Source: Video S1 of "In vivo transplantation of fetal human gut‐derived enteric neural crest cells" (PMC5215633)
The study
The authors isolate enteric neural crest cells (ENCC) from fetal human gut (12–15 weeks) by sorting for p75, label them with lentivirus, grow them as neurospheres and transplant these into the distal colon of immunodeficient Rag2-/γc-/C5- mice at postnatal day 21. They then examine the donor cells in the host gut.

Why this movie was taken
It belongs to the calcium imaging tests of transplanted cells. Only the human donor cells carry the calcium sensor GCaMP5G (brighter when calcium rises); host cells are not labelled with it. The recipient colon was removed and imaged ex vivo while the host's endogenous nerve fibres were stimulated electrically at a point about 200 µm from the transplanted cells. Single greyscale panel, 120 frames, 512 by 512 pixels. Frame interval, scale and moment of stimulation are not given, and the two frames seen carry no labels.

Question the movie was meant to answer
Does the GCaMP signal in the transplanted cells and their fibres change when the host's nerve fibres are stimulated, and if so where and when?

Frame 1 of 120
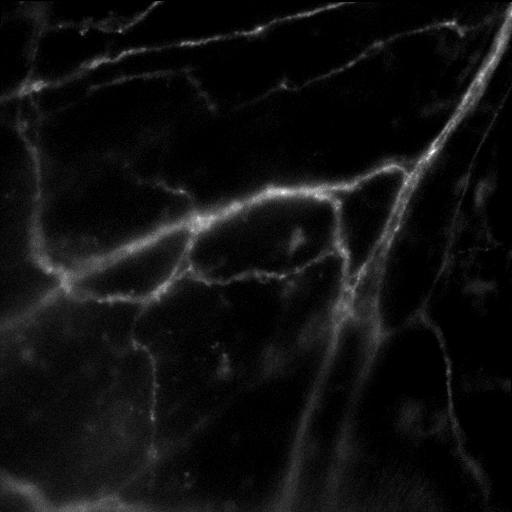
Human enteric neural crest cells transplanted into the mouse colon have built the fibre network seen here. Only donor cells carry GCaMP5G, so the host's ganglia, muscle and nerve fibres are present but dark. Donor processes run together in thick bundles that split and rejoin around dark spaces, and thinner, beaded branches leave them. The beads may be varicosities, the swellings from which enteric axons release transmitter. Clear cell bodies are scarce: the small swellings at branch points and the faint, blurred patches between fibres could be somata, but could also be crossing fibres, out-of-focus cells or autofluorescence.

In enteric neurons generally, an action potential opens voltage-gated calcium channels, and the calcium that enters binds the sensor and brightens it. Host axons often excite their targets with acetylcholine acting on nicotinic receptors. Stimulating host fibres about 200 µm away therefore asks whether host activity reaches the donor cells. A response alone would not prove a synapse, since current could also excite donor axons passing near the electrode.

The network is probably at rest now, with moderate signal spread along most fibres. One frame cannot confirm this: brighter bundles may simply hold more fibres or more sensor, so this frame serves as a provisional baseline.

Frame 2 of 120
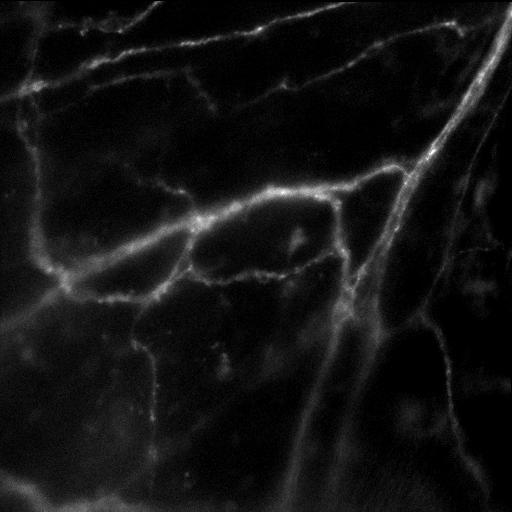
The donor network shows no calcium response over this one frame step. The whole field brightens slightly, but the empty gaps between fibres gain about as much as most of the faint patches, so the step belongs to the lamp or camera settling rather than to calcium entering donor axons. No bundle, beaded branch or possible cell body stands out from this even change, and the brightest spots along the bundles are the same ones as before. This fits the idea that they mark more fibres or more sensor rather than brief calcium entry, though two frames cannot exclude a steady, raised calcium level.

The network is therefore probably still at rest, with the host fibres either not yet stimulated or not yet affecting the donor cells. The fibres also hold their positions, so the host muscle is not visibly contracting and shifting them here. With the frame interval and stimulus time unknown, the lack of change does not count against a host-to-donor connection. Frame 2 makes a safer baseline than frame 1.

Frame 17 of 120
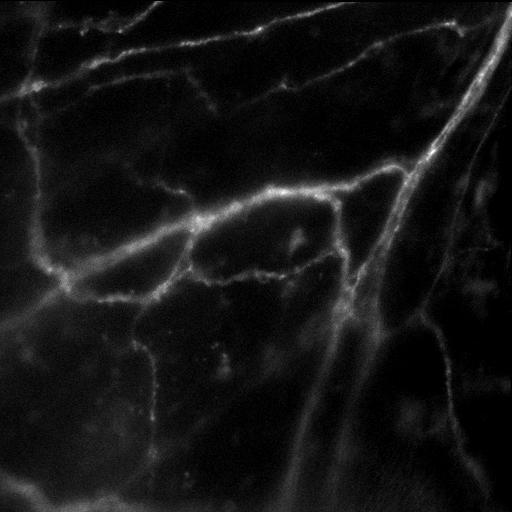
The donor network remains quiet through frame 17, with no calcium rise that stands out from flicker in the thick bundles, the beaded branches or the faint patches that may be somata. No wave of brightening travels along a bundle, and no single varicosity or branch point flashes on its own. The donor fibres therefore show no obvious spontaneous firing here, although single action potentials may bring in too little calcium for GCaMP5G to reveal by eye.

The same beads and junctions stay brightest throughout, which strengthens the view that they hold more sensor or more overlapping fibres, though a sustained calcium level is still possible. The fibres also keep their positions, so the host muscle is not visibly contracting around them. Most likely the host fibres have not yet been stimulated and this is the pre-stimulus baseline, but a stimulus that failed to recruit these donor fibres would look the same.

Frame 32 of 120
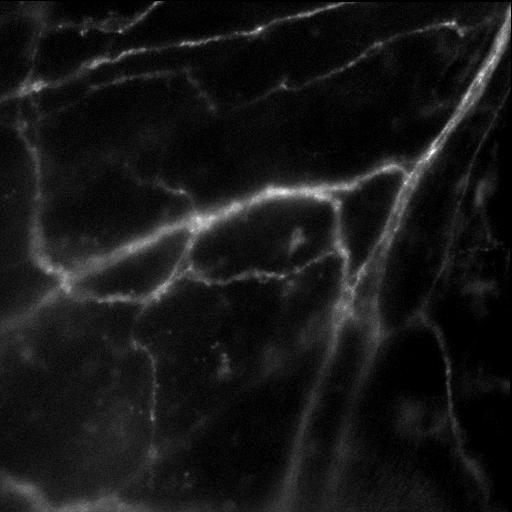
The donor network is still quiet at frame 32. Neither the thick bundles nor the beaded branches show a sustained rise in GCaMP5G signal, no brightening travels along a fibre, and the faint patches that may be somata stay at the same level. Calcium in these fibres is therefore steady as far as the eye can tell, so there is still no sign of host activity reaching them.

The only difference is among the thinnest processes beside the large bundle, where a fine side branch looks slightly clearer and its neighbour sits slightly differently. The clarity varies from frame to frame and the thick bundles do not brighten with it, so slight tissue movement or a focus change explains it better than calcium entry. At most, the host muscle may be relaxing or twitching weakly there. The longer quiet stretch strengthens the baseline reading, but an ineffective stimulus remains possible.

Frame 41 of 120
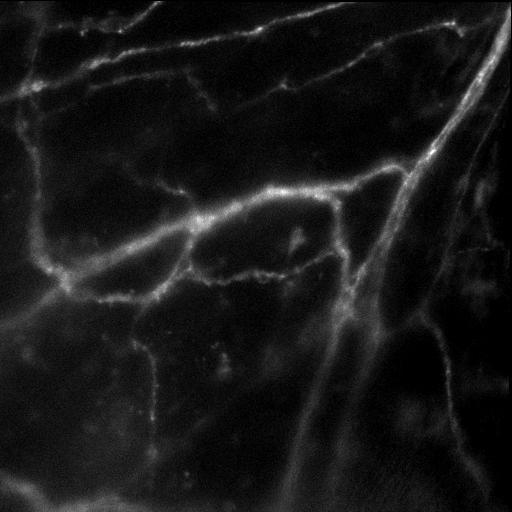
The donor network stays quiet up to the last frame of this stretch, where calcium may just be starting to rise. At frame 41, GCaMP5G along the bundle between the central node and the left-hand junction, and in its continuation beyond, steps up by about 2–4%. This is too small to see by eye, but it exceeds the ordinary frame-to-frame flicker of these fibres. The loop's arch may gain slightly, while the large bundle on the other side does not. One small step could still be chance, so this counts only as a possible first trace of host activity or direct current reaching some human axons. Before it, no brightening started at one point or travelled along a fibre, so the axons show no strong firing by themselves.

The thinnest processes beside the large bundle again differ slightly, while the bundle itself holds its place and brightness. That combination fits a small local shift of tissue or focus better than calcium entry; weak relaxation or twitching of the host muscle there remains a guess.

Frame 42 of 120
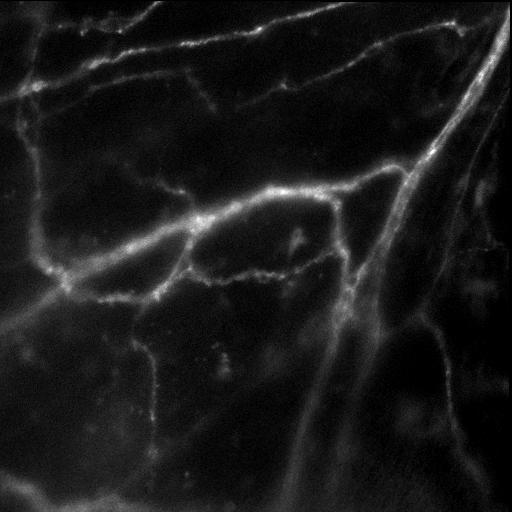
Calcium is now rising in the donor axons, the first clear response in the movie. In one frame, GCaMP5G climbs by about a fifth along the bundle from the central node to the left-hand junction and in its continuation beyond. The loop's side branch and the long fibre across the top gain about 15%, the arch and the loop's lower side about 10%, and the beaded branch below the loop about 8%. The climbing bundle and the large bundle on the other side gain only about 5%. The response is therefore graded across much of the network rather than confined to one path, as expected if many axons are excited and differ in firing, sensor level or depth.

The fibres barely move and their widths stay nearly the same, so sharper focus does not explain the gain. The brightening appears along the whole stretch within one frame, so its direction is unresolved. Action potentials opening calcium channels would spread this fast, probably after host stimulation, but synaptic drive and current directly exciting donor axons would look alike.

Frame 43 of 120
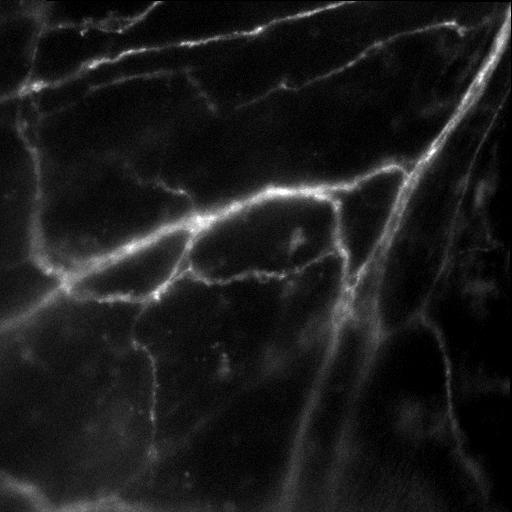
The calcium rise in the donor axons continues steeply, which confirms that frame 42 caught the start of a response. GCaMP5G in the bundle from the central node to the left-hand junction, and in its continuation, is now about 40% above its resting level, roughly double the gain one frame earlier. Other fibres join in: the long fibre across the top is up by about a third, the loop's side branch by 30%, the arch by a quarter, and the large bundle, the climbing bundle and the beaded branch below the loop by 10–15%. The excitation therefore reaches much of the donor network, strongest near the left-hand junction.

A nearly constant gain per frame fits a train of action potentials that keeps letting in calcium faster than pumps clear it, though slow sensor binding could stretch a shorter burst. No travelling front is visible. The loop's paired strands look crisper, so a small focus shift may add a little. Host stimulation is the likely trigger, but synaptic drive and direct excitation remain indistinguishable.

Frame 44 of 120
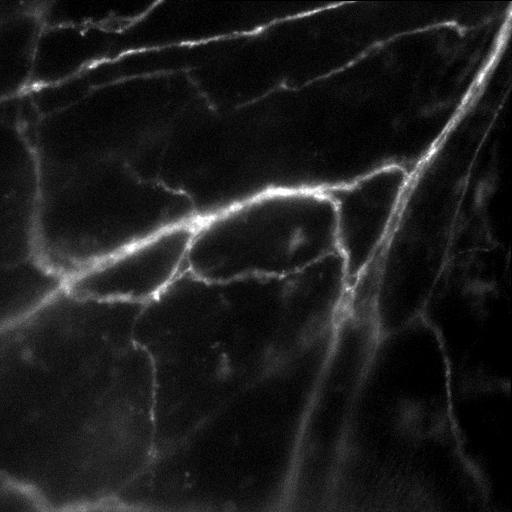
Calcium in the donor axons is still climbing at nearly the same pace. GCaMP5G along the bundle from the central node to the left-hand junction is now more than 60% above rest, with its continuation and the long fibre across the top up by more than half and the loop's arch and side branch by about 40%. The large bundle on the other side and the beaded branch below the loop gain less, about 20% each. Three frames of steady climbing rule out flicker and fit axons that are still firing, or slow sensor binding after a short burst. The signal rises along each fibre together, so the direction stays hidden.

The gut wall is also starting to move through focus. The loop's paired strands separate more clearly and a hair-thin process appears above the node, while beads on the climbing bundle blur. Sharper focus adds to the brightness of some fibres, but signal summed across their whole width rises too, so calcium carries most of the change. A weak host muscle movement could cause the shift. The slanting process below the loop also becomes easier to follow, which may be focus, calcium or both.

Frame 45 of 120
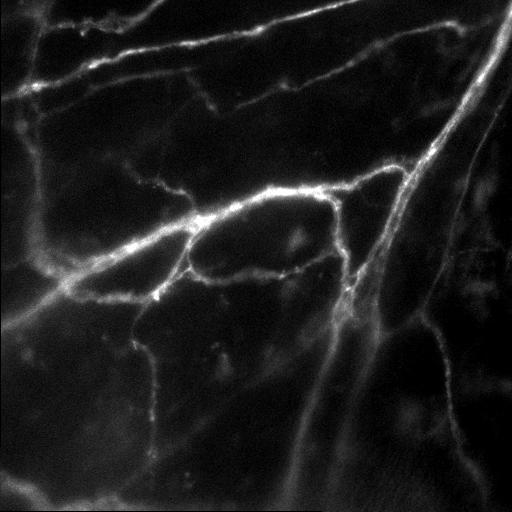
Calcium in the donor axons is reaching its peak: the rise continues but slows. GCaMP5G along the bundle from the central node to the left-hand junction is about 80% above rest, with the continuation up by two thirds, the long fibre across the top by about 60%, the loop's arch and side branch by about half and the large bundle by about a quarter. The beaded branch below the loop stops brightening and the climbing bundle dims slightly. Slowing along the strongest fibres suggests that calcium entry is now nearly balanced by clearance, or that the sensor is catching up. Still no front travels along a fibre.

The tissue is moving too. Strands become clearer within the bundle near the junction, while the beaded lower side of the loop and the climbing bundle blur, as expected if the gut wall tilts through focus. A thin blank margin shows that the movie was realigned and that the wall has begun to slide. Host muscle contracting weakly after the stimulus could do this, but so could drift. Focus inflates some gains and hides others, yet the rise was well advanced before this movement grew.

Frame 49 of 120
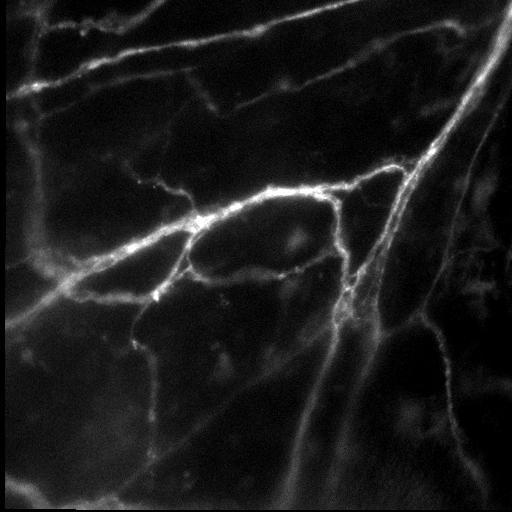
The donor axons pass their calcium peak in this stretch and begin to recover. GCaMP5G along the bundle from the central node to the left-hand junction tops out about one frame after frame 45, then falls to about 70% above rest by frame 49, while its continuation falls to about 60% and the long fibre across the top to 45%. The arch and the large bundle slip only slightly. A rise over a few frames followed by an immediate turn fits a burst that has ended, with pumps and exchangers now removing calcium. No front travels along the bundle in the decline either.

The gut wall is now clearly moving. The blank margin left by realignment widens, so the tissue has slid further, and it does so after the calcium signal has peaked. Depth has changed too: the second long fibre near the top, the climbing bundle and the beaded branch below the loop blur, while strands near the large bundle's lower junction sharpen. Host muscle contracting after the stimulus is a likely cause, though drift remains possible. The slanting process below the loop gains clarity as part of this shift, so its brightening is weak evidence of activity.

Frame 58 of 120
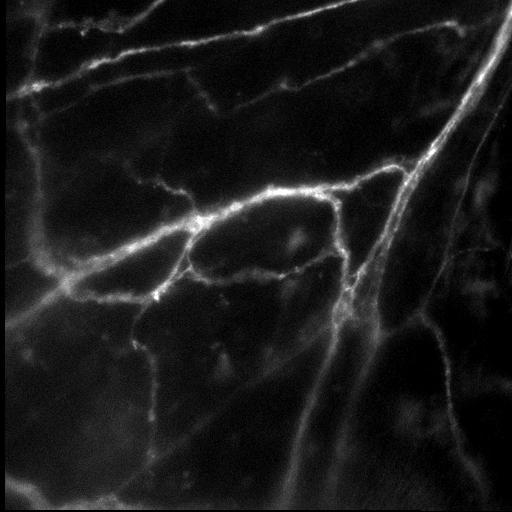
The donor axons are clearing their calcium. GCaMP5G fades smoothly along the bundle between the central node and the left-hand junction, from about 70% to 45% above rest, and in its continuation from 60% to 35%. The loop's arch and side branch lose about a tenth of resting level, and the large bundle on its upper stretch hardly changes. The fibres that rose most fall fastest in absolute terms, with no second rise, which fits one burst that has ended while pumps and exchangers remove calcium and the sensor slowly lets it go. No front is visible in the decline.

The gut wall is still displaced sideways, but it is settling back in depth: the second long fibre near the top, the climbing bundle and the beaded lower side of the loop sharpen again. Relaxing host muscle could do this, as could drift. Refocusing does not account for the fading, because signal summed across the whole width of the strongest bundle falls as well. A real calcium response is therefore well supported, although its exact size in fibres that went in and out of focus remains uncertain.

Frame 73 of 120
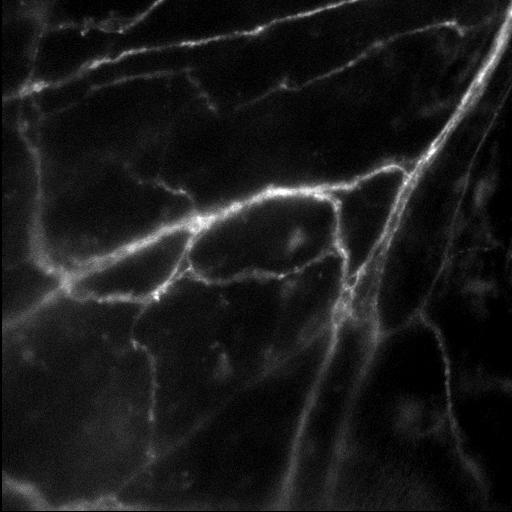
The donor axons continue to clear calcium, more slowly, and have not yet returned to rest. GCaMP5G between the central node and the left-hand junction is still about 30% above its level before the rise, and its continuation about 20%. The loop's arch and the large bundle fade as well, to about 20% above, and so does the long fibre across the top, so recovery involves the whole set of fibres that brightened. The decline flattens as expected when pumps and exchangers work on less and less calcium, with no second rise and no travelling front. The axons therefore show no sign of renewed firing. Bleaching may contribute a little, but a fall that is largest where the rise was largest fits calcium clearance better.

The gut wall is also easing back toward its earlier position, as the realignment margin narrows, which fits relaxing host muscle or reversing drift. Several fibres sharpen only slightly during the fading, so focus does not explain it. Whether host synapses or direct current started the response remains open.

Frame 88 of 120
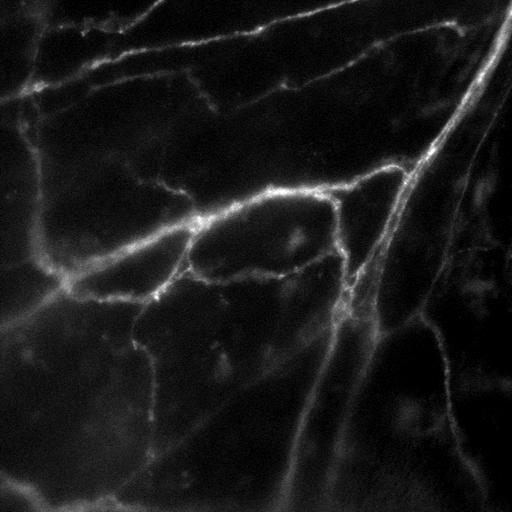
Calcium in the donor axons is still drifting down rather than settled. GCaMP5G between the central node and the left-hand junction falls by a further 7% of its resting level, leaving it about a quarter above the level before the rise, while its continuation is now only about 12% above. The arch, the loop's side branch and the large bundle fade a little too. The change is slow enough to miss by eye but well beyond flicker. No bundle brightens again and no front travels along a fibre, so the axons show no sign of a second burst or of rhythmic firing. A long tail after one excitation fits slow final clearance of calcium, perhaps with weak continued firing, plus some bleaching, since faint patches off the main fibres dim slightly as well.

The gut wall has nearly returned to its starting position sideways, since the realignment margin has closed, and most fibres hold their sharpness. Reversible movement fits host muscle that contracted and relaxed better than one-way drift, but the muscle itself is unlabelled. With focus nearly steady, most of this fading is unlikely to be movement.

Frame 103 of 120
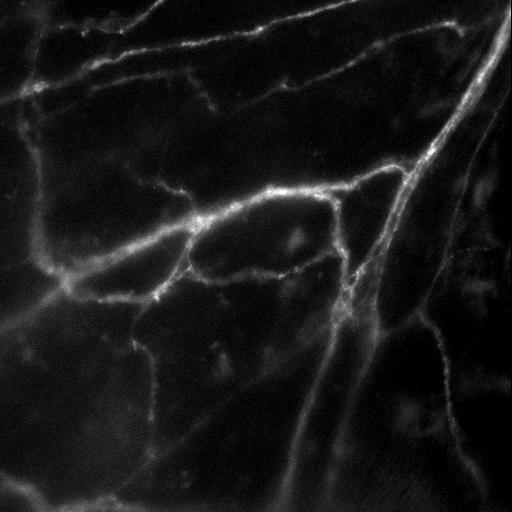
The donor network shows no new activity through frame 103, and its signal keeps sinking slowly. Between the central node and the left-hand junction, GCaMP5G falls from about 24% to 18% above its level before the rise, and in the continuation from about 12% to 7%. The arch and the large bundle also lose a few per cent. This slow, smooth fall is the tail of the single response, with calcium still being removed or the sensor still releasing it. Bleaching probably contributes, because faint patches away from the main fibres dim by about 3% over the same stretch. No bundle or possible cell body brightens again, so there is no sign of a second stimulus taking effect, of delayed firing passed on through the network, or of spontaneous bursts. Weak firing could still go unseen.

The fibres nearly keep their positions and sharpness, so the host muscle shows no new contraction and movement explains little of the fading. The axons have not fully returned to their starting level, and the slow tail adds nothing on whether host synapses or direct current caused the response.

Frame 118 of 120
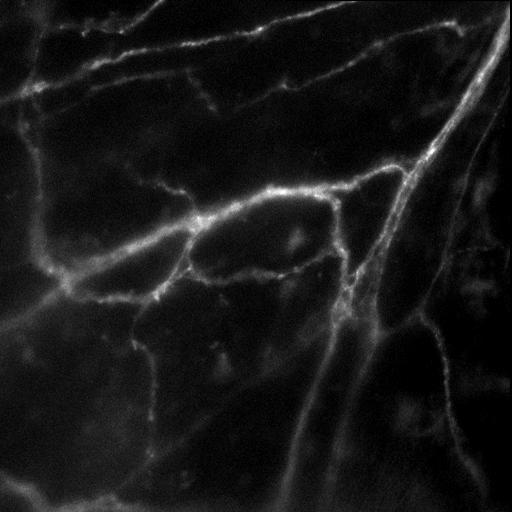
The donor network shows no second response almost to the end of the movie. In the axons that responded most, between the central node and the left-hand junction, GCaMP5G is still falling and stands about 12% above its level before the rise, while the continuation beyond is almost back. The arch and the large bundle also fade a little further. Faint patches off the fibres now dim slightly as well, so bleaching and the last calcium clearance probably both contribute. A sliver of realignment margin is present, so the gut wall has slid very slightly, but the fibres stay sharp and the slow fade carries on smoothly through it.

Overall, the movie supports one calcium rise spread across much of the donor fibre network. It starts at about frame 41 or 42, peaks near frame 45 or 46 and fades over tens of frames, with no repeat. Host stimulation is the likely trigger, but its timing is not marked. Separating synaptic drive from direct current would need, for example, a nicotinic blocker, although its failure to abolish the response would not exclude other transmitters.

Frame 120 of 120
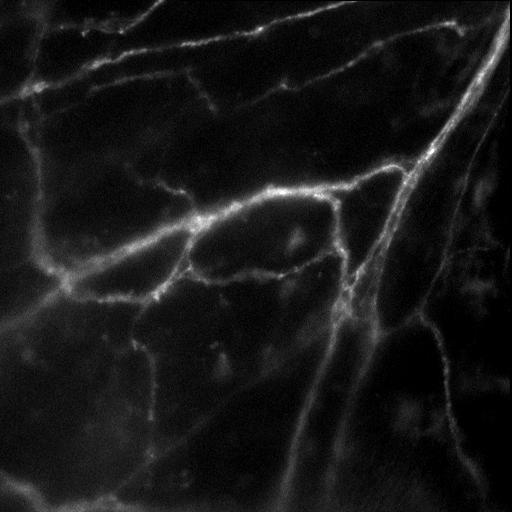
The donor network ends the movie without a second response. From frame 118 to 120, GCaMP5G changes by about 1% or less along the axons that responded most, between the central node and the left-hand junction and beyond it, and no other bundle or possible cell body brightens. The fibres also stay sharp and nearly in place, so the host muscle shows no new contraction.

The end level is not quite the starting level. The bundle between the node and the junction remains about 11% brighter than before the rise, and the arch about as much, while the continuation has come back to within a few per cent. Some calcium may still be waiting to be cleared, but these fibres are also slightly narrower and sharper than at the start, so a lasting change in depth could leave the same excess. Bleaching works the other way and may hide part of it. The quiet ending fits donor axons that keep calcium low unless driven, but it cannot show whether they could respond again, because no second stimulus is marked.

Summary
Human donor neural crest cells in the mouse colon have formed bundled, branching GCaMP5G-positive fibres; clear cell bodies are scarce. In neurons, action potentials admit calcium, which brightens the sensor until pumps and exchangers remove it. The donor fibres are quiet through about frame 40, apart from slow, even brightening of the whole field. At frame 41 a trace of a rise appears between the central node and the left-hand junction and in the continuation beyond, and from frame 42 the signal climbs steadily. It peaks at frames 45–46, about 80% above rest in that bundle, 70% in the continuation, 60% in the long fibre across the top, 50% in the loop's arch and side branch, and 25% in the upper large bundle. It turns down at once and fades over tens of frames: the strongest bundle is about 45% above rest at frame 58, 30% at 73 and 11% at 120. There is no second rise.

The gut wall also tilts through focus from about frame 44 and slides furthest near frames 50–54, perhaps because host muscle contracted, then largely returns sideways. Depth does not fully recover. Focus changes alter individual gains, but signal summed across fibre widths rises and falls too, so the main event is calcium.

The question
Yes for the change, partly for its cause. GCaMP5G rises once in donor fibres, from frame 41 or 42 to 45–46, then declines slowly. The rise is strongest from the central node to the left-hand junction and beyond, but it covers much of the network; thin beaded branches gain about 20–30% before they blur. The possible cell bodies change little more than the background. Most fibres rise together within about a frame, so no direction can be read.

Because the stimulus is unmarked, the movie cannot show that host stimulation caused the rise, or give its delay. In this group's earlier study of mouse donor cells, stimulating host fibres 200 µm away for 2 s evoked calcium rises in donor cell bodies and fibres, recorded at two images per second and abolished by tetrodotoxin [PMC4732685]. If the same settings were used here, which is a guess, the four- to five-frame climb would match a 2 s train. Tetrodotoxin stops action potentials however they start, so that control does not separate synaptic drive from current exciting donor axons directly.

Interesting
1. Donor fibres brightened unequally, from about a tenth to about four fifths above rest. Some bundles may hold more recruited axons, or fibres may differ in sensor level or depth. Confidence is high that gains differ between bundles, low for the reason. Volume imaging with a calcium-insensitive label, repeated with hexamethonium and then tetrodotoxin, would test recruitment and nicotinic input.

2. The gut wall's slide was greatest several frames after the calcium peak, then largely eased back. Stimulation may have engaged host motor pathways; whether donor axons helped drive the muscle is only a guess. Confidence is high for movement and its later peak, low for its cause. Nifedipine would test muscle contraction, and optogenetic stimulation of donor cells alone would test their contribution.

3. Donor axons share thick bundles that split and rejoin, with few visible somata. They may follow host nerve tracts, as mouse donor cells do in host colon [PMC4732685], or form bundles themselves. Confidence is moderate for bundling, low for guidance here. Staining for human-specific markers, host axons and glia, plus tracing back to somata, would distinguish these.

